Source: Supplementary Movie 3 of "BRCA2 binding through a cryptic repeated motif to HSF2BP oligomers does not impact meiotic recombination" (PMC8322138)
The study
The authors examine how HSF2BP binds BRCA2, a protein needed for homologous recombination, and test what the binding does in cultured cells and in mice. Earlier work mapped the binding to a BRCA2 region encoded mostly by exons 12 and 13.

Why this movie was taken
It is one of three live recordings of HSF2BP-GFP in mouse embryonic stem cells with different Brca2 alleles: wild type (Movie 1), exon 12 deleted (Movie 2) and exons 12–14 deleted (this one, by file order and caption). Both alleles carry the deletion. GFP is knocked in at both Hsf2bp alleles, so the grey signal is HSF2BP-GFP at its native level. Single panel, 488 nm excitation, HiLo illumination, 37 °C. The methods give 19.2 frames per second (about 52 ms apart), 100 nm pixels and 200 frames per cell; this file has 301 frames, so exact timing is unsure. The description says nuclei are filmed; no structure is labelled. No clock or scale bar is described.

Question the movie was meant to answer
How is HSF2BP-GFP distributed and how does it move in living cells carrying this Brca2 deletion?

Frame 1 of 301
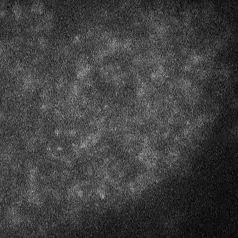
HSF2BP normally works in meiosis, but mouse embryonic stem cells also express it, and here every copy carries GFP at its native level. Its partner BRCA2 loads RAD51 onto single-stranded DNA at breaks and damaged forks. Earlier live imaging showed nuclear BRCA2 travelling as multi-protein particles, some diffusing slowly and some pausing. HSF2BP held by BRCA2 should therefore share that movement and appear as discrete, trackable spots. Both Brca2 alleles here lack exons 12–14, which includes most of the mapped binding region, so the movie tests where HSF2BP goes when that attachment site is removed. Free HSF2BP, even as an oligomer, would probably cross about a micrometre within one roughly 50 ms exposure and blur into haze.

In this frame, HSF2BP-GFP is mostly such a haze: it fills the cell area with broad, uneven patches and falls away at the margin toward the darker, probably cell-free area. The weaker patches may be nucleoli or other regions that exclude the protein, but no nuclear boundary is clear. A few small brighter points stand out only slightly from the noise; they could be residual complexes, autofluorescence or chance photon clusters. The distribution fits mostly dispersed HSF2BP, but one frame cannot show mobility; whether any point persists and moves will be the test.

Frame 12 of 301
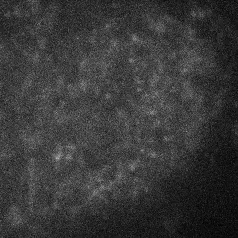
Most HSF2BP-GFP is moving fast: over roughly 0.6 s, if the stated rate applies, its brighter patches repeatedly dissolve and re-form elsewhere, usually within a frame or two. A streak and a blurred patch to the left of the rounded, probably nuclear area hold still, so drift is not the cause. At native expression, the patches are probably chance crowding of diffusing molecules or oligomers, in and out of focus, plus photon noise. This corrects the first note: most of the unevenness is not fixed anatomy, although a darker hollow in the lower part of that area recurs and could be a nucleolus.

One faint point right of centre stays put through about the last five frames, roughly 0.25 s. It could be HSF2BP held on chromatin or in a larger complex, or autofluorescence. So the haze now looks mobile as well as dispersed, as expected if BRCA2 no longer holds HSF2BP, but the wild-type movie is needed to attribute this to the deletion.

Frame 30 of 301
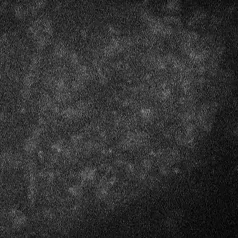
HSF2BP-GFP keeps exchanging quickly: over roughly another 0.9 s its patches turn over throughout the rounded area, with no net build-up into foci. The bright pair of patches near its lower left edge still shows about 0.15 s in, then disperses, and a broad patch toward the upper left persists for about 0.4 s, so some outlast the usual frame or two, perhaps as larger or slower assemblies. Patches now occupy the lower hollow too, which weakens its earlier reading as a nucleolus.

Compact points surface along the lower right margin several times, but at sites up to about a micrometre apart, so they need not mark one chromatin site; separate molecules or small oligomers passing through focus would look the same. None is clearly followed as a moving, BRCA2-like particle in this interval. The haze has lost about a fifth of its signal, probably to bleaching. The mostly unattached pool still fits the deletion, though a few residual complexes are not excluded.

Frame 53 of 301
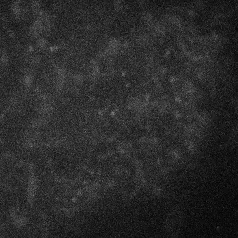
HSF2BP-GFP remains mostly a fast-exchanging pool: over about 1.2 s at the stated rate, patches across the probable nucleus keep rearranging, and none grows into a lasting focus. Compact points do surface, one near the left edge early on, a brighter one lower left midway, and now a close pair near the centre, but each has gone, or was absent, about 0.2 s away. They are probably oligomers or small complexes briefly slowing or crossing the focal plane, though noise could produce the faintest.

The steadier signal behaves differently. The streak and lower-left patch lie outside the rounded area, but a patch at its upper edge and another low in its centre also hold their places once the flickering haze is averaged out. These are probably cytoplasmic organelles beside, above or below the nucleus, autofluorescent or holding slow material, rather than HSF2BP bound to chromatin. The haze has dimmed by about another fifth, more likely from bleaching than protein loss. Slow, BRCA2-like particles are still not evident.

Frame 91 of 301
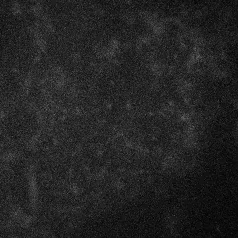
Most HSF2BP-GFP still exchanges quickly over about 2 s at the stated rate, but a small fraction now stays visible long enough to follow. The brightest particle sits in the upper right of the probable nucleus for about 0.5 s. A point near the lower right margin holds nearly still for about 0.3 s, one in the lower left creeps about 0.4 micrometre in 0.5 s, and further points keep surfacing in the lower right, alone or in a small cluster, until shortly before this frame. Such slowness fits HSF2BP in larger oligomers, in residual complexes or briefly on chromatin; at the repeatedly used lower right area, different molecules passing through remain possible. Points near the centre mostly come and go.

The fast haze has dimmed further, probably by bleaching, which helps such rare slow particles stand out. It leaves a broken brighter arc along the upper and right margin around a darker interior. The patch at the upper edge stays put throughout. Such signal could be perinuclear autofluorescence now less masked by GFP, and need not be bound HSF2BP.

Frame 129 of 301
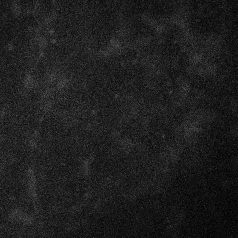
Most HSF2BP-GFP inside the probable nucleus is still a fast-exchanging pool, but one particle in its lower left now gives a clear track. Over about 1.3 s from the start of this interval it flickers yet creeps only about 0.9 micrometre, far slower than freely diffusing HSF2BP should move. Other points hold nearly still for about 0.2-0.3 s, one low in the centre and one to the right. These could be large HSF2BP oligomers, residual complexes carrying BRCA2 or another partner, or HSF2BP slowed by chromatin; the movie cannot say which. They are a small minority, and most compact points still disappear within a frame or two.

With the haze dimmer still, the upper and right arc shows as a fairly steady band around the darker interior, which fits perinuclear cytoplasm or autofluorescence better than HSF2BP collecting at the nuclear edge. The diffuse patch low in the centre keeps the same position it has held since the start, so it is more likely out-of-focus organelle material than an exchanging HSF2BP pool.

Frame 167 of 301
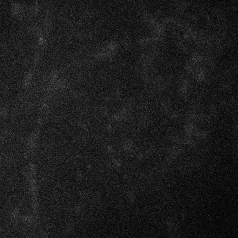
HSF2BP-GFP inside the probable nucleus is still a fast-exchanging pool. Over about 2 s at the stated rate, a sharp point surfaces in the lower centre late in the interval, and the loose cluster now there does not match points seen about 0.3 s earlier. The longest-lived point, in the lower left, is followed for only about 0.3 s, so slow particles are scarcer here. The diffuse low-central patch looks ragged in single frames because few photons reach the camera, but its centre stays within about 0.2 micrometre. It therefore behaves as one fixed body, probably an organelle above or below the nucleus, rather than as HSF2BP exchanging locally.

As this pool dims further, probably by bleaching, slower material stands out around it. The left streak now joins a thin, nearly continuous line, while the upper and right arc appears as kinked, patchy threads that shift only slightly. These probably mark thin cytoplasm beside the nucleus or between neighbouring cells, with autofluorescent organelles such as mitochondria. Because this slow signal outlasts the nuclear haze, it should not be counted as chromatin-bound HSF2BP.

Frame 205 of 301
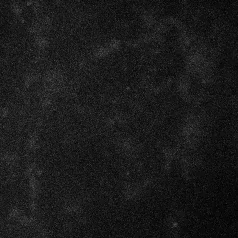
HSF2BP-GFP in the probable nucleus is now a thin, mostly fast-exchanging pool, and a few slow particles stand out against it. One in the upper part of the interior stays within about 0.2 micrometre for the last second or so at the stated rate, flickering but returning to the same spot and still there now. Nearby, a second drifts about half a micrometre in 0.4 s, and a third steps about a micrometre across the interior in 0.2 s. So held, slow and faster particles coexist. The held one fits a chromatin contact or residual complex; the others could be oligomers or small complexes, and bleaching, blinking or loss of focus could end any of them.

The surrounding band persists, with the upper patch joined to the right-hand arc by a thin bridge. Its threads keep their overall layout with small changes of shape, as slow perinuclear cytoplasm with autofluorescent organelles would. A point beyond the nucleus's lower right margin holds its place over the last 0.3 s, on a patch already faintly present earlier, so it is weak evidence for chromatin binding. The haze dims little further, so background may now contribute much of it.

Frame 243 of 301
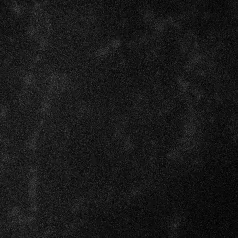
HSF2BP-GFP in the probable nucleus gives mostly brief, isolated points. The held particle in the upper interior lasts about another 0.15 s and then vanishes. A close pair surfaces in the lower centre at about 0.3 s, a faint point near the centre stays put for about 0.25 s soon after, and another near the centre drifts about 0.6 micrometre in 0.25 s at about 1.3 s, while a pair shows nearby. None stands out at the end. Probably a few unbleached oligomers or small complexes are slowing, binding briefly or crossing focus; such short tracks may end by bleaching as easily as by release, so they cannot give binding times.

The surrounding band keeps its layout. Its upper bridge stays connected throughout, with single-frame gaps no larger than photon noise, while the right-hand threads change shape modestly, as flexible cytoplasmic organelles, perhaps mitochondria, could. The low-central patch also holds one place, so it may be similar material above or below the nucleus. The point beyond the lower right margin vanishes and returns, again outside the nucleus.

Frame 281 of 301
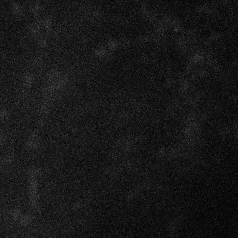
HSF2BP-GFP in the probable nucleus has nearly run out of visible fluorescence: over about 2 s at the stated rate, only isolated points surface. One appears near the lower right edge at about 1.3 s and another closer to the centre 0.35 s later, and no point there can be followed for more than a few frames. The unattached pool probably bleaches as a whole because its molecules mix quickly, with little unbleached protein to replace them. The absence of slow, BRCA2-like particles this late is therefore weak evidence; the brighter early frames carry the case.

The low-central patch stays near one place while the haze fades, which favours autofluorescence or out-of-focus material over exchanging HSF2BP. The right-hand threads open into a small loop and close up again while keeping their overall course, and the upper patch, its bridge and the left streak hold, as expected of flexible organelles in perinuclear cytoplasm. A compact point brightens on the upper part of this band and is seen in most frames of the last 0.8 s. It moves little and lies outside the nuclear interior, so it does not indicate chromatin binding.

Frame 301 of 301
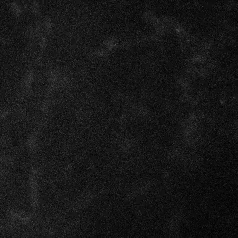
HSF2BP-GFP in the probable nucleus shows no new behaviour over this last second or so: only faint, fluctuating haze remains in the interior, without a lasting compact point. The low-central patch holds its place, as autofluorescent or out-of-focus material would. On the inner side of the right-hand band a small spot brightens on and off between about 0.3 and 0.7 s, and the point on the upper part of the band still flickers near its earlier place. Both fit perinuclear organelles, although a passing HSF2BP complex could add to either.

Across the movie, HSF2BP forms mainly a fast-exchanging pool, with a small minority of particles that creep or stay put for about 0.3-1.3 s. In the wild-type recording many nuclear spots stay in place: about 60% are still there four frames later, against about 10% here and an intermediate share in the exon 12 deletion cell. Losing the BRCA2 attachment site should produce that loss of held particles. With one cell per genotype and unequal brightness, this supports the deletion as the cause without proving it, and the few slow particles could be oligomers, residual complexes or brief chromatin contacts.

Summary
BRCA2 loads RAD51 during homologous recombination and, in earlier live imaging, moved through stem-cell nuclei as multimeric complexes, slow or pausing [PMC8324294]. HSF2BP attached to it should share that movement, whereas free protein should mostly blur during each exposure. In these stem cells, lacking Brca2 exons 12–14, HSF2BP-GFP began as a broad, uneven haze across the probable nucleus and beyond it. From 0 to about 3 s, assuming 19.2 frames per second, its patches dissolved and re-formed, usually within a frame or two, while surrounding signal held still, arguing against drift. A small minority of particles lasted longer: several stayed put or crept for 0.3–0.5 s at about 3–5 s, one crept about 0.9 micrometre between 4.6 and 5.9 s, and one held its place, flickering, for about 1.2 s near 10 s. About 85% of the nuclear haze had gone when its fading levelled off, falling with a time constant of roughly 4 s, probably through bleaching of a well-mixed pool. This exposed fixed patches and thread-like material present from the start, probably perinuclear cytoplasm with autofluorescent organelles.

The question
HSF2BP-GFP is mostly diffuse and fast-exchanging in this cell, with only a few slow or held particles. The wild-type movie looks quite different: its nucleus is filled with spots, about 60% of which are still in place four frames (about 0.2 s) later, against about 10% here. The exon 12 deletion cell is intermediate (about 20–25%), with sharp points over a diffuse background. This fits loss of most BRCA2 attachment when exons 12–14 are missing, with partial attachment probably left when only exon 12 is missing. It is one cell per genotype, with unequal brightness and frame timing assumed equal, and it measures neither binding nor diffusion coefficients. Frames 1–130 carry the case; frames 243–301 are too bleached for the absence of particles to mean much.

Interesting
A few particles move slowly or stay put within the mobile pool (frames 90–115 and 185–208). That they are real is fairly certain, since such tracks nearly vanish when frame order is shuffled; what they are is not. HSF2BP oligomers, which its N-terminal region can form in vitro [PMC7188823], residual complexes or chromatin contacts are possible. HaloTag single-molecule tracking, with oligomerisation mutants and BRCA2 depletion, would separate these.

The nuclear haze fades more than the surrounding threads and patches, whose contrast falls only modestly. I am fairly confident of this contrast, less so that the survivors are autofluorescent mitochondria; a slow cytoplasmic HSF2BP pool is possible. Untagged cells imaged identically, plus mitochondrial and nuclear-envelope markers, would tell.

The early haze extends beyond the rounded probable nucleus (frame 1), whereas in the wild-type cell the bright signal is more confined. Losing BRCA2 attachment might leave more HSF2BP outside the nucleus, but out-of-focus light, autofluorescence or neighbouring cells could explain it, so confidence is low. Nuclear-to-cytoplasmic ratios with a DNA marker, compared across the three Brca2 genotypes and untagged cells, would test it.

